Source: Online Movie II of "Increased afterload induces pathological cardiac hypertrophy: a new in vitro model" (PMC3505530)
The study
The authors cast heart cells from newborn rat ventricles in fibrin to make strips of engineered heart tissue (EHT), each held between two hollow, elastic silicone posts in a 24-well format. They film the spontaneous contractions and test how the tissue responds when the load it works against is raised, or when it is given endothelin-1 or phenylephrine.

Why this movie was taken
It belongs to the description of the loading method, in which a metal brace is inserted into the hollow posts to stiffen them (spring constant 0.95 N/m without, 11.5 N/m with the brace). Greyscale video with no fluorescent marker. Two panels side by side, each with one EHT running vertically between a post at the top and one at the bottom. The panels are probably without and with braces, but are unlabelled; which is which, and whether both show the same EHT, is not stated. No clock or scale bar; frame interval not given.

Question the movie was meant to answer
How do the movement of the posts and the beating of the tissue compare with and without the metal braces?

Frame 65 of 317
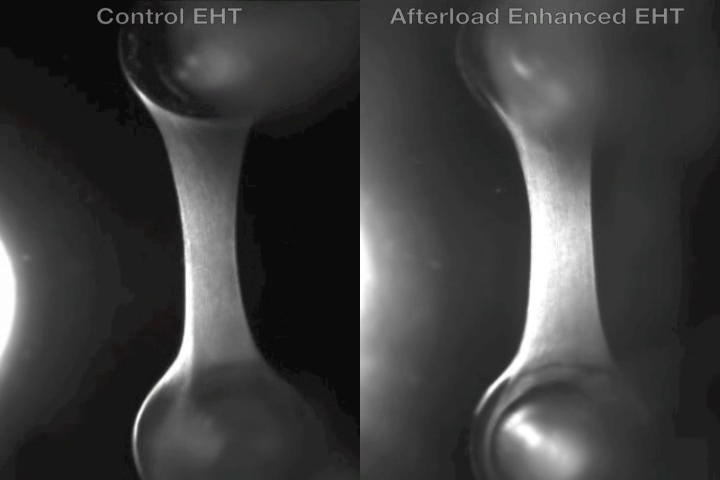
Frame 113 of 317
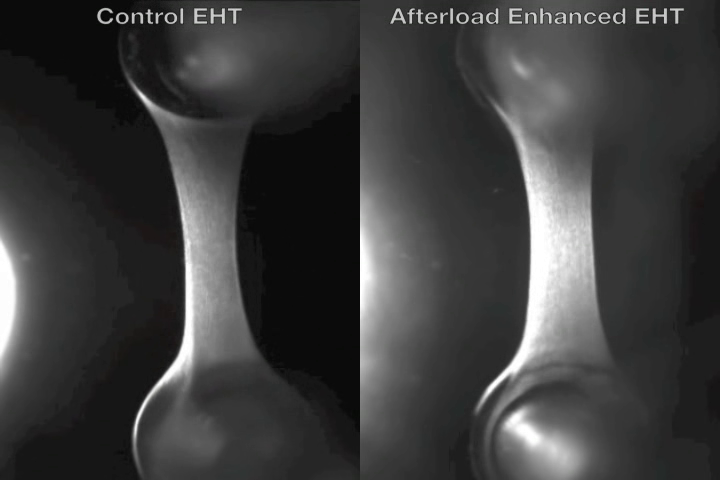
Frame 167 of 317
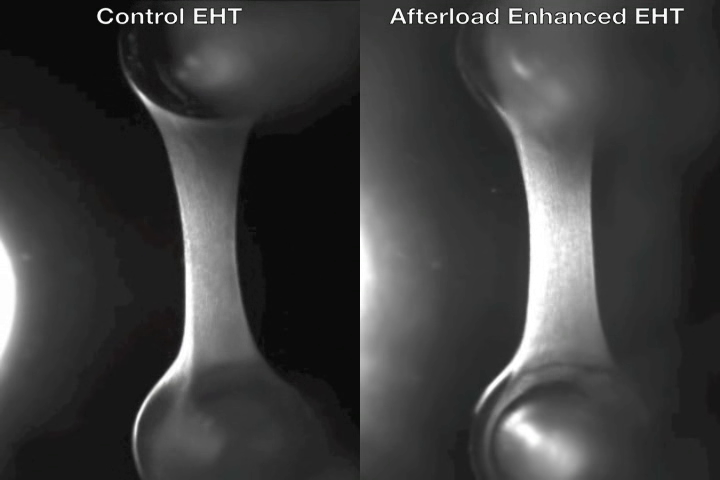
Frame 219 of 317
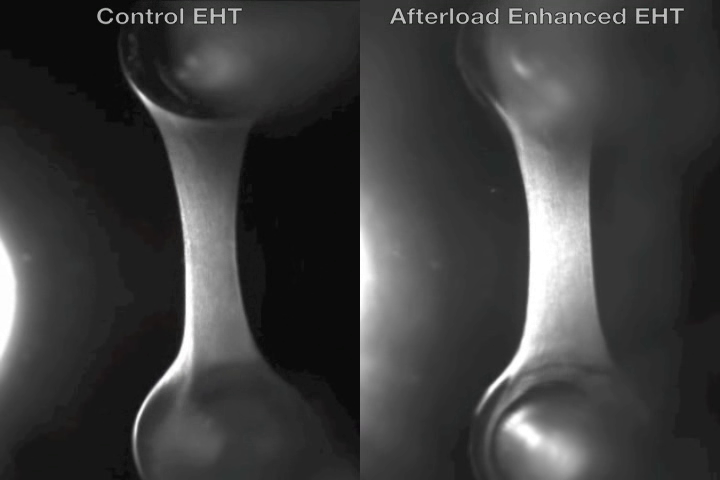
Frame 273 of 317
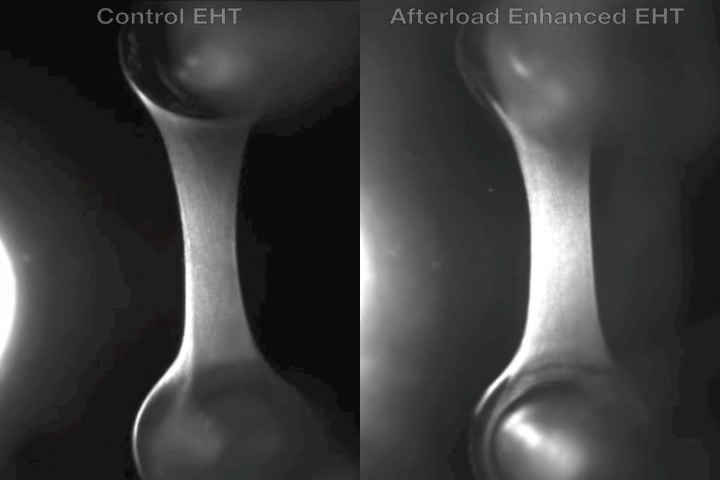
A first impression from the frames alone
Waist thickens more than the post movement can explain, so the cells are probably less isometric than the posts. Each braced beat thickens the waist by about 3 percent but shortens the strip by just under 1 percent. A uniform strip of constant volume would thicken by well under 1 percent, whereas the control's thickening agrees with its shortening. The inference is internal shortening: the muscular middle contracts and stretches softer or less muscular tissue around the posts. If so, brace stiffness overstates the load change the sarcomeres experience, and end tissue suffers a stretch in each beat. Rotation or a changing cross-section could imitate the effect.

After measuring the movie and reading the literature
Braced heart strip widens without matching middle shortening
In the one filmed strip of lab-grown heart tissue held by stiffened posts, all 39 tracked beats widened the waist by about 3% although the ends barely moved and the surface texture in the middle shortened by only about 1%, too little to account for the widening, whose cause cannot be settled without a side view.

The cause of the finding cannot be settled from this movie, because it needs a side view and there is none. What can be settled is the observation, and how much of the proposed explanation survives.

The observation is real. The braced strip rests for 32 frames, and its waist then wobbles by 0.045 px. In all 39 tracked beats the waist widens, by 2.9-3.8%, with both edges moving outward and at every brightness level tried. The posts approach by only 0.4-0.5%, enough for 0.2-0.3% of widening. The unbraced control widens about as much as its 16.7% shortening predicts, and the unbraced strip of the second movie rather less. Only one braced strip was filmed.

The proposed cause was hidden shortening of the middle, about 6% being needed. Surface texture shortens by a median of 0.6-1.1% per beat, depending on the column, and never by 3% (0 of 39 in each column). Warped copies of these frames, with shading held still and noise added, return an imposed 6% as about 5.7% and an imposed 3% as about 2.9%. Hence the visible surface does not shorten enough.

Part of the idea survives. The middle shortens somewhat more than the posts show, and tissue near the upper post lengthens by about 1.3 px in 38 of 39 beats. Smooth shading does not produce this, though a sharp shadow was not tested. The lower end shortens instead of stretching, so end stretch is one-sided. A small departure from post-defined isometric contraction is likely; a large error in the sarcomere load is not supported.

The excess widening is then most simply a change in depth: flattening or turning of the strip, with about 2% loss of depth if volume is constant. That is inference. Several results weaken it. The left core is saturated and untracked. The tracker reads 12.6% in the control against 16.7% between the rims, and needed seeding there. One unstable early run showed a steep local drop in the middle, and short stretches of the profile are steep with opposite neighbours. Patchy or deep shortening remains possible.

The passages and figures read in the source paper report less post deflection and unchanged rate, and measure function after brace removal. Uneven strain between posts and unequal bulging in isometric muscle are established (nearest: PMC10965069; PMC4974924). What remains is one measured mismatch and a caution: width is a poor proxy for shortening in near-isometric strips.

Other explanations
(a) First reader's internal shortening. As cause of the widening: about 0.15, since 0/39 beats reach even half of the required 6%. As a small real effect: about 0.6. For: middle texture shortens 0.6-1.1% against 0.4-0.5% at the posts, and the upper end lengthens in 38/39 beats by about 1.3 px (fits 1.3-3.1%); a rigid shift under smooth static shading is tracked correctly there (1.37-1.5 of 1.5 px). Against: the lower end shortens (2-4%) rather than stretches, so 'both ends stretched' is wrong; a sharp post shadow was not simulated; displacement reads almost zero under that shadow.
(b) Surface does not report deep or saturated muscle, or strain is patchy: about 0.25; untested.
(c) Concave edges straightening: left sagitta 11.4 to 10.2 px but right 6.1 to 6.8; arc lengths -0.3% and 0. About 0.05.
(d) Bloom, blur, jitter, brightness: below 0.03.
(e) Motion toward the camera: would magnify length too, which shortens; below 0.03.

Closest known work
Nearest: PMC10965069 (opened in passages), MicroBundleCompute, which tracks texture in cardiac microbundles between pillars and reports heterogeneous subdomain strain, extension beside compression. Same kind of measurement; different tissue, no brace. PMC13492994 (opened): 670 microbundles, modes of lateral deformation and anisotropic stretching, varied stiffness. PMC4974924 (opened): isometric human tibialis anterior shortens and bulges at constant volume, mainly in thickness, so bulging is unequal; skeletal, true 3D. PMC7351515 (opened): modelled lengthened parts in an isometric muscle. PMC12949192 (opened): distinguishes isometric control of a whole trabecula from a segment. What is left as new: the quantitative mismatch between width, surface strain and post movement in one braced EHT.

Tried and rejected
Lucas-Kanade in the middle: unstable, and its one large drop (y 236-260) would have favoured the first reader. One run without output. Unseeded control tracking failed in several bands; seeded run used, three bands near y 221-237 mistracked and dropped by correlation. Edge straightening: weak, asymmetric. Widths near insertions: tapered edges slide past fixed rows. Lateral spread: saturation border. Force: no scale bar for the braced panel.

